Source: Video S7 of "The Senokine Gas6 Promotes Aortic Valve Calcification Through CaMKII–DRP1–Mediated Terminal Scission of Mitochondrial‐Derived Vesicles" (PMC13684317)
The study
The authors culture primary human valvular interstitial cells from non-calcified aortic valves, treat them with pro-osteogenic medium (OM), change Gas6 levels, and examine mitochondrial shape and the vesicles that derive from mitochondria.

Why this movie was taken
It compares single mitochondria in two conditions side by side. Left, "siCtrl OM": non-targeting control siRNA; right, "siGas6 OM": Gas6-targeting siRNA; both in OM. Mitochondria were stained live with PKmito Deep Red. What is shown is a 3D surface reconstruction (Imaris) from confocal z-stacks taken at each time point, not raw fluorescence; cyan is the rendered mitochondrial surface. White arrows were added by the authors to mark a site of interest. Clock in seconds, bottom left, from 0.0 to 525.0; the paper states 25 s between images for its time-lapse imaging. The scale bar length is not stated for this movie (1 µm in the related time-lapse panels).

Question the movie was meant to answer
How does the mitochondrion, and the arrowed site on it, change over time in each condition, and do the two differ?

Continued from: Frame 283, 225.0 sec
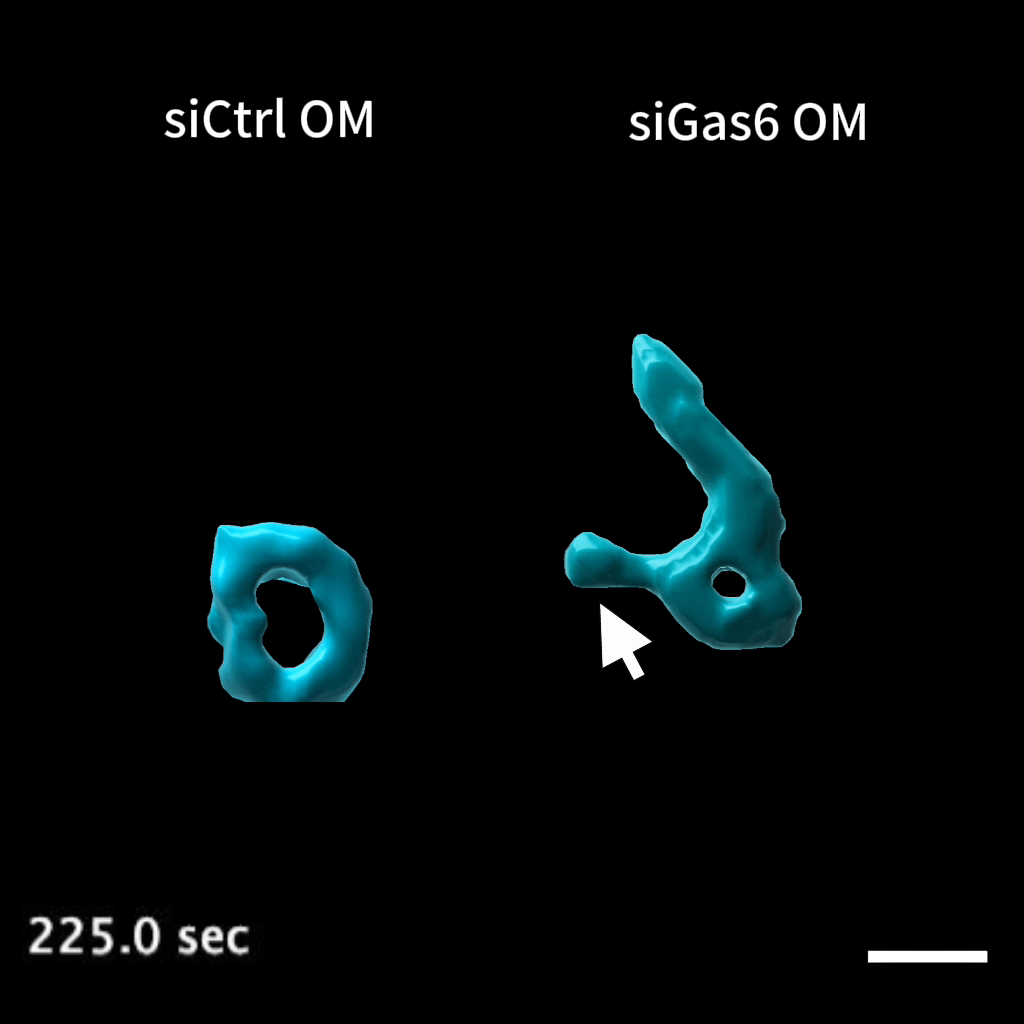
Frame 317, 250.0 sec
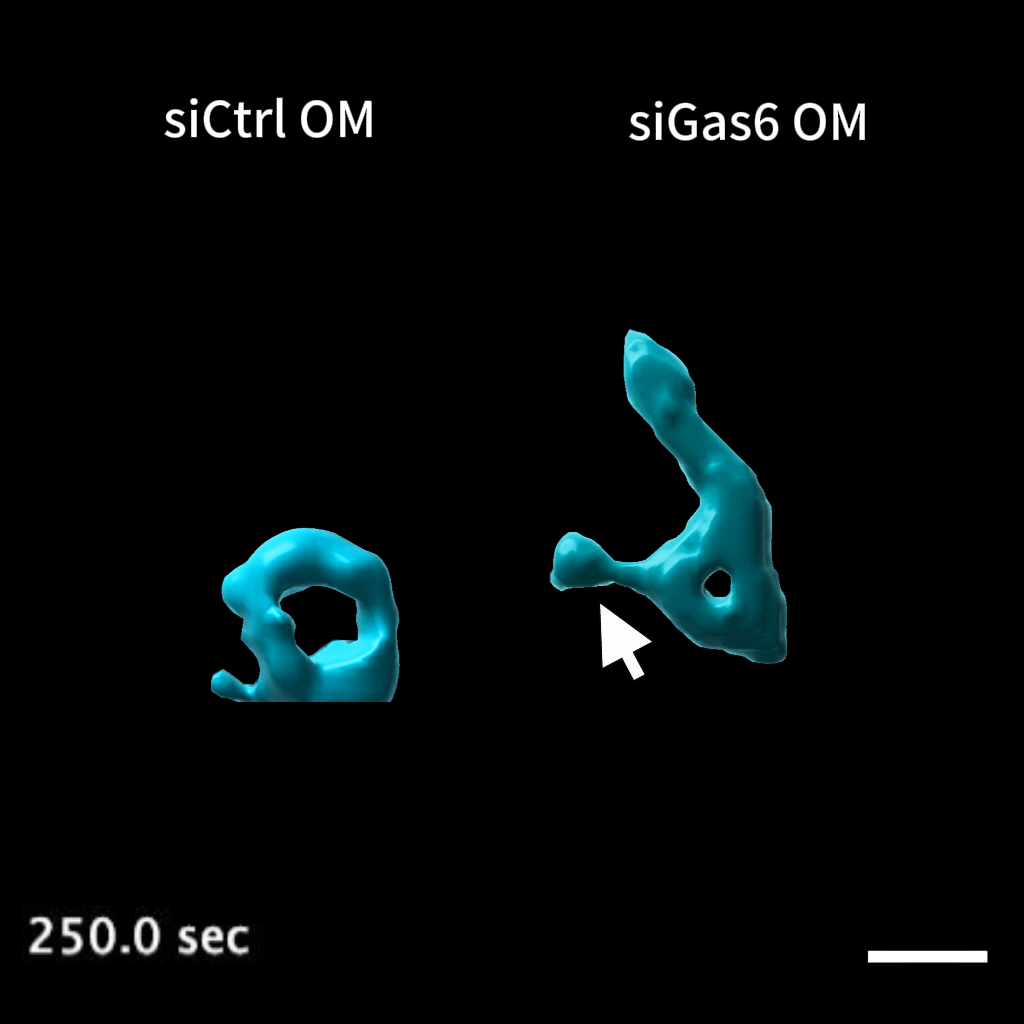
The Gas6-depleted mitochondrion has started another round of constriction: its neck narrows from about 0.29 to 0.18 µm while the knob stays the same size. The whole organelle shifts slightly the same way as the knob, so the neck thins with little real stretching. That favours local squeezing over a strong new pull, with the neck's contents probably passing mainly toward the body; DRP1 could do this, but is not visible. The long arm is also beading into a swollen end on a slimmer shaft, and the body's blunt end has drawn out into a corner, so redistribution extends beyond the arrowed site. The neck remains continuous.

The control ring stays closed while bulging on one side and showing a small knob on a thin stalk near the volume limit. This could be a new bud, a branch moving into view, or the earlier piece rejoined; its absence in earlier frames prevents tracing its identity. Protrusion alone therefore does not distinguish the conditions; so far only the control has visibly separated one.

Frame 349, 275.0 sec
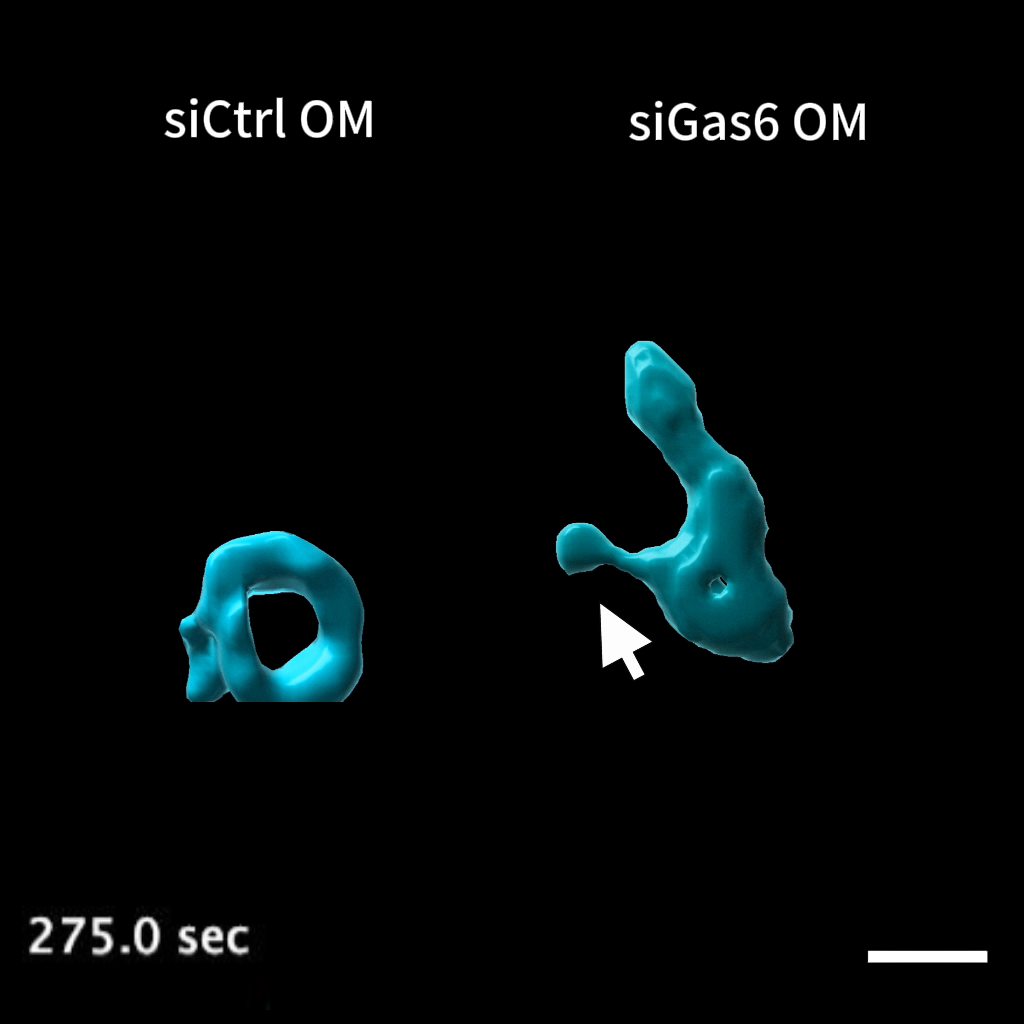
The Gas6-depleted mitochondrion has tightened its constriction further, still without cutting. Its knob is now nearly spherical on a thinner neck, yet the tip reaches no further from the body. Thinning without extension again favours local squeezing, or membrane relaxing toward a bead-and-thread shape, over a fresh pull. DRP1 could supply the squeeze but is unseen. The knob did not grow, so material leaving the neck probably went mostly into the body. There the opening has almost closed and the blunt end looks fuller, while the long arm has shortened, so it may be contributing too.

The control ring stays closed and has smoothed, losing its inner bump as it shifts about 0.3 µm (if the bar is 1 µm). The stalked knob has given way to a side branch that runs along the ring and joins it higher up. It may have fused with the ring's bulge, or rotation may have revealed an existing branch. No second release is visible, so the contrast still rests on one event.

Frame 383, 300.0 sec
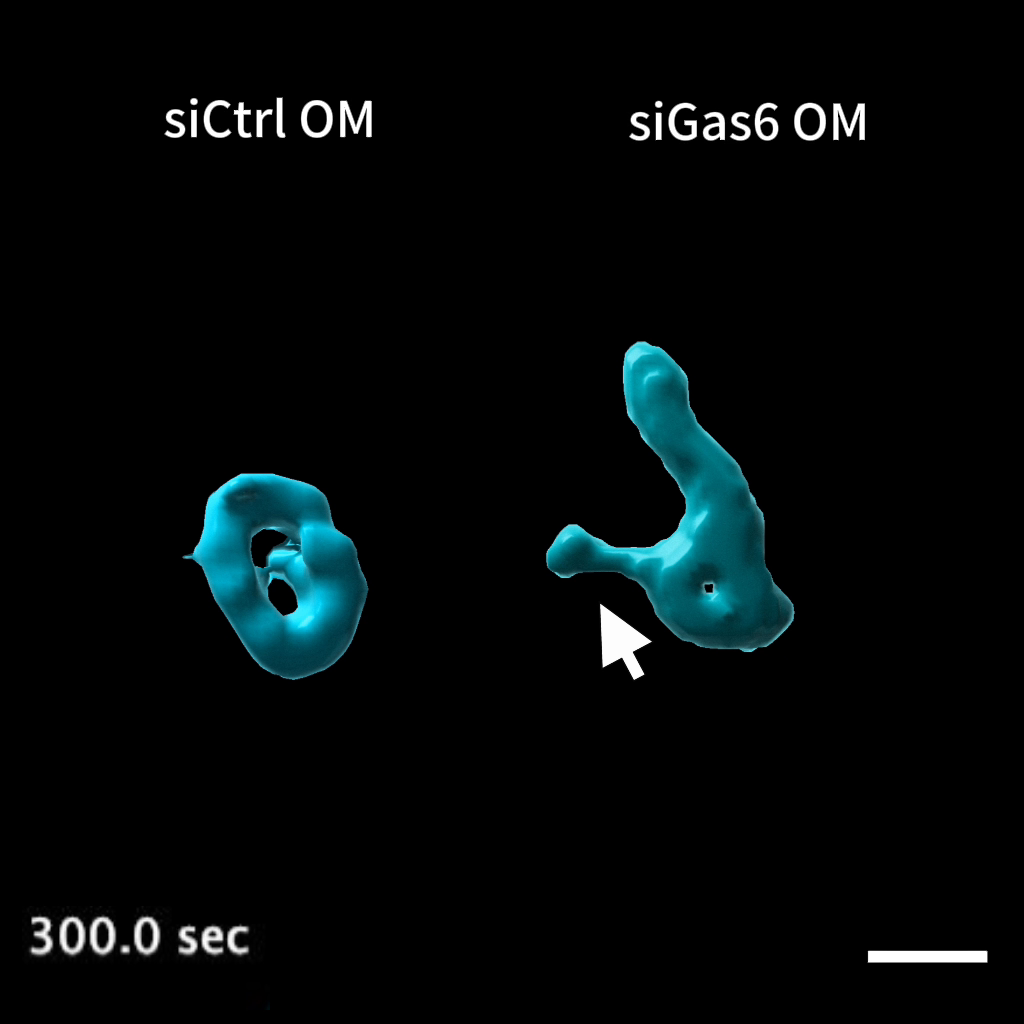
The Gas6-depleted mitochondrion has partly let its constriction go for a third time, after relaxing at 100 s and at 200-225 s. The neck has become thicker and more even, from about 0.15 to 0.20 µm, and the knob has lost its spherical shape without clearly shrinking. Membrane and matrix have therefore probably spread along knob and neck, with some supplied from the body. The tip nevertheless reaches slightly further out, as at 225 s, so pulling may continue after the squeeze is lost. The long arm has also lost its beading, suggesting that relaxation extends beyond the arrowed site. DRP1 that assembles without cutting would fit. So would reversible constriction of the inner compartment, which other cells show repeatedly and more often when DRP1 is inhibited (PMC5472732); PKmito would report it.

The control ring has moved about 0.5 µm back into view. An inward branch now bridges its opening, while its outer side branch is reduced to a thin spike. Both could be remodelling, but one limb also looks stepped, so tilt or overlapping tubules could contribute. No second release is visible.

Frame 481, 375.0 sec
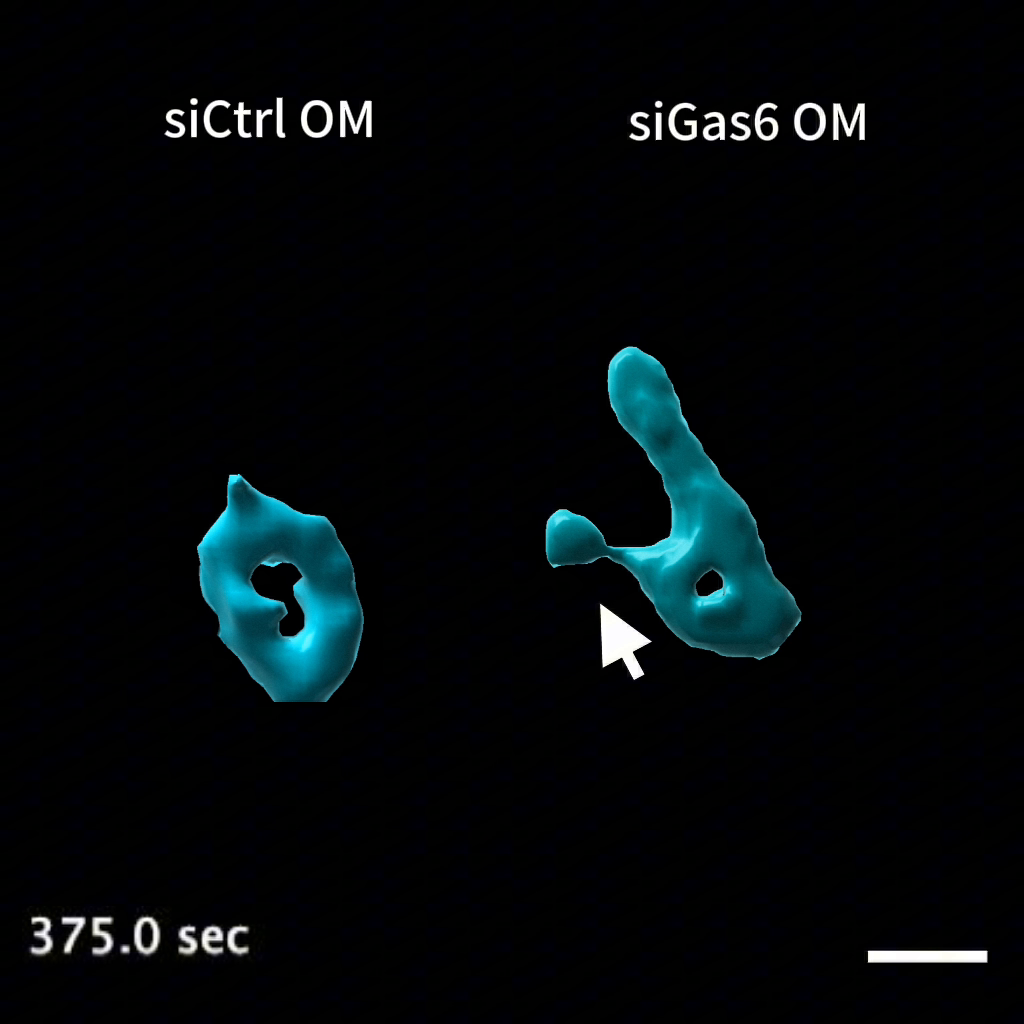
The Gas6-depleted mitochondrion constricts to its limit, and its knob may have separated for a moment. The knob first rounds as the neck collapses to a thread about 0.07 µm wide, below what confocal imaging can resolve. In the authors' fluorescence movie of the same mitochondrion, the matching time point shows no signal at all across a gap of about 0.2 µm. One image later, 25 s on, a faint link is back. By 375 s the reconstruction shows the same: a full knob, a pinch right beside it about 0.1 µm wide, and the rest of the neck widening toward the body. Either a thread too thin to detect persisted, or the inner compartment parted and rejoined. Inner-membrane constriction inside an intact outer membrane could look like this to PKmito. A pinch at the knob's edge suits DRP1, but passive beading fits too. The body's opening has widened again.

The control ring loses its inner bridge, then shows an inward finger and a pointed outer protrusion, while staying closed and drifting against its volume limit. The bridge's rapid loss suggests a transient branch or thin material crossing the surface threshold. Gas6 depletion has not prevented near-complete necking here, and the brief gap means the intact thread is not proof that scission failed.

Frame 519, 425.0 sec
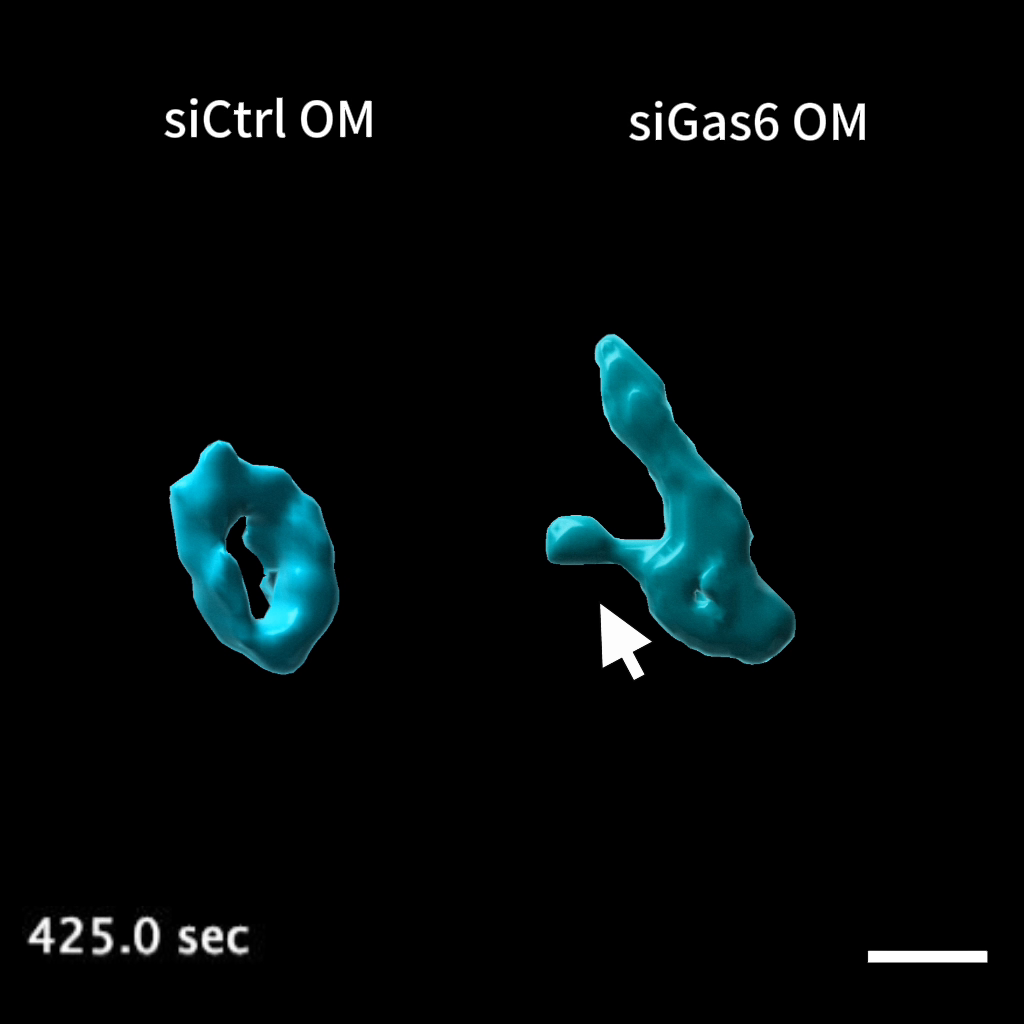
The Gas6-depleted mitochondrion has backed away from its tightest constriction, so near-complete necking again ends with the knob attached. By 400 s the thread beside the knob has thickened into a short, open neck about 0.2 µm wide and the knob has flattened and lost height, so membrane and matrix probably flowed between them. In the matched fluorescence the link between them also brightens again. This is the fourth reversal, suggesting that starting a constriction is not the problem here; completing it, or keeping the parts separate, may be. DRP1 that disassembles before cutting would fit, as would passive beading. The body's opening has shrunk to a dimple and the long arm has extended with a slimmer tip. This panel has not yet advanced at 425 s, so its stillness there means nothing.

The control ring's surface carries an elongated side bud on a thin neck at 400 s, absent at 425 s. The matched fluorescence shows no signal where that bud lies, so it is probably a reconstruction artefact rather than a bud that was released or retracted. The ring stays closed, with its opening lengthened and its inward finger reduced.

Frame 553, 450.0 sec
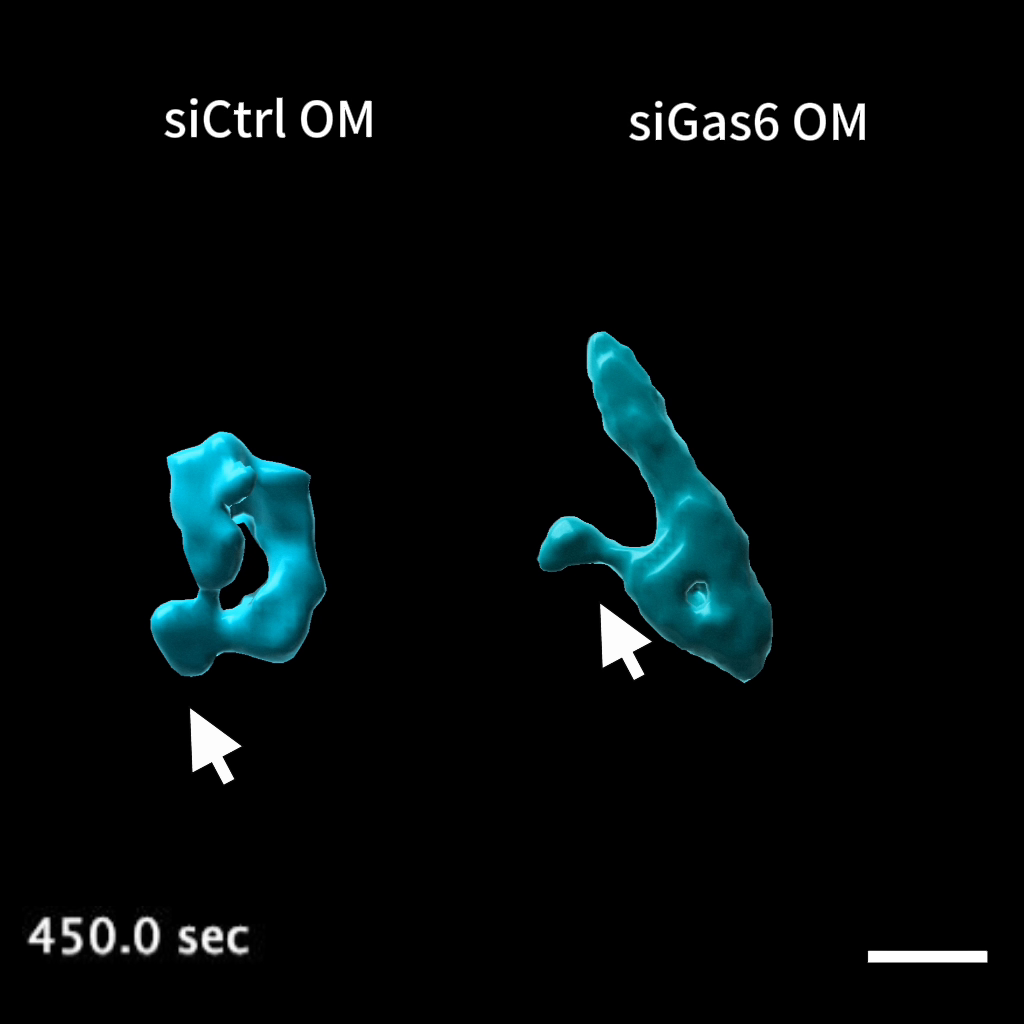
The control mitochondrion has formed another large lobe, with constriction again on two sides of a junction. A thin strand about 0.17 µm wide links the lobe to one limb of the ring, and a broader waist joins it to the other, much as before the first release. The matched fluorescence confirms an attached lobe here. The lobe is about 0.6 µm across, close to the size of the earlier piece, but in that fluorescence it is only about half as bright as the earlier piece, which was saturated. It could be a new bud at a recurrently constricted site, ring material pushed outward, or, less easily given its dimness, the old piece emerging again. It appeared within one step, so its origin is unresolved, and it remains attached.

The Gas6-depleted mitochondrion keeps its knob, now slanted on a tapered, open neck about as wide as before. Its blunt end has drawn to a point, the long arm is slimmer, and the dimple has reopened, so redistribution continues without a cut.

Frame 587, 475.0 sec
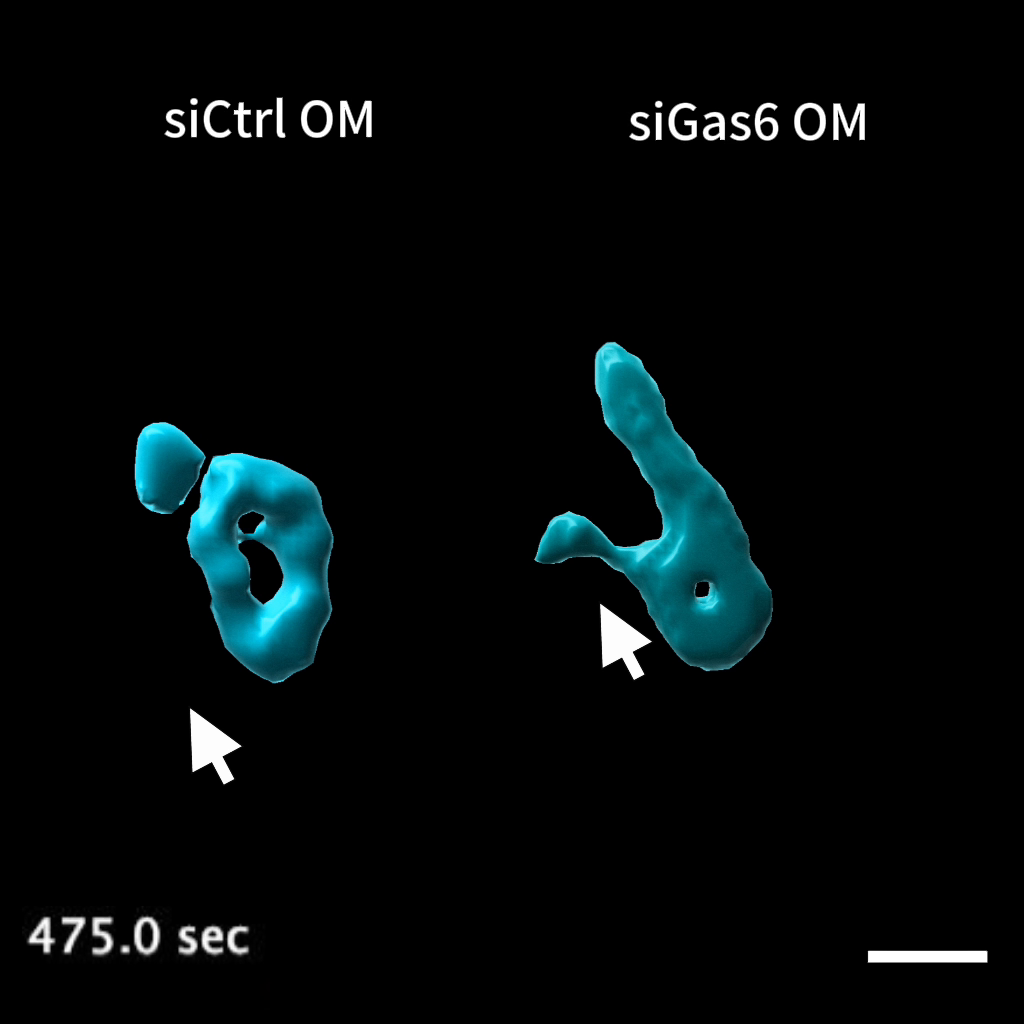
The control mitochondrion has lost its arrowed lobe, and a body now lies beside the opposite end of the ring, apparently separate but probably still linked. The reconstruction shows a narrow gap, but the matched fluorescence movie shows a faint, continuous bridge across it, unlike the empty gap after the first release. Its straight edge, closely matching the ring's, therefore looks more like a surface boundary than a fresh cut. If this is the old lobe, it moved about 1.4 µm in 25 s, well within the reach of motor transport. The ring has closed smoothly where the lobe sat, so reabsorption there and a new bud here are at least as likely. A second release is not established. A thin bridge again crosses the ring's opening.

The Gas6-depleted mitochondrion still holds its knob, now smaller on a slightly thinner neck. Its blunt end has rounded, the dimple has opened right through, and the long arm has shortened, so membrane and matrix keep redistributing without scission.

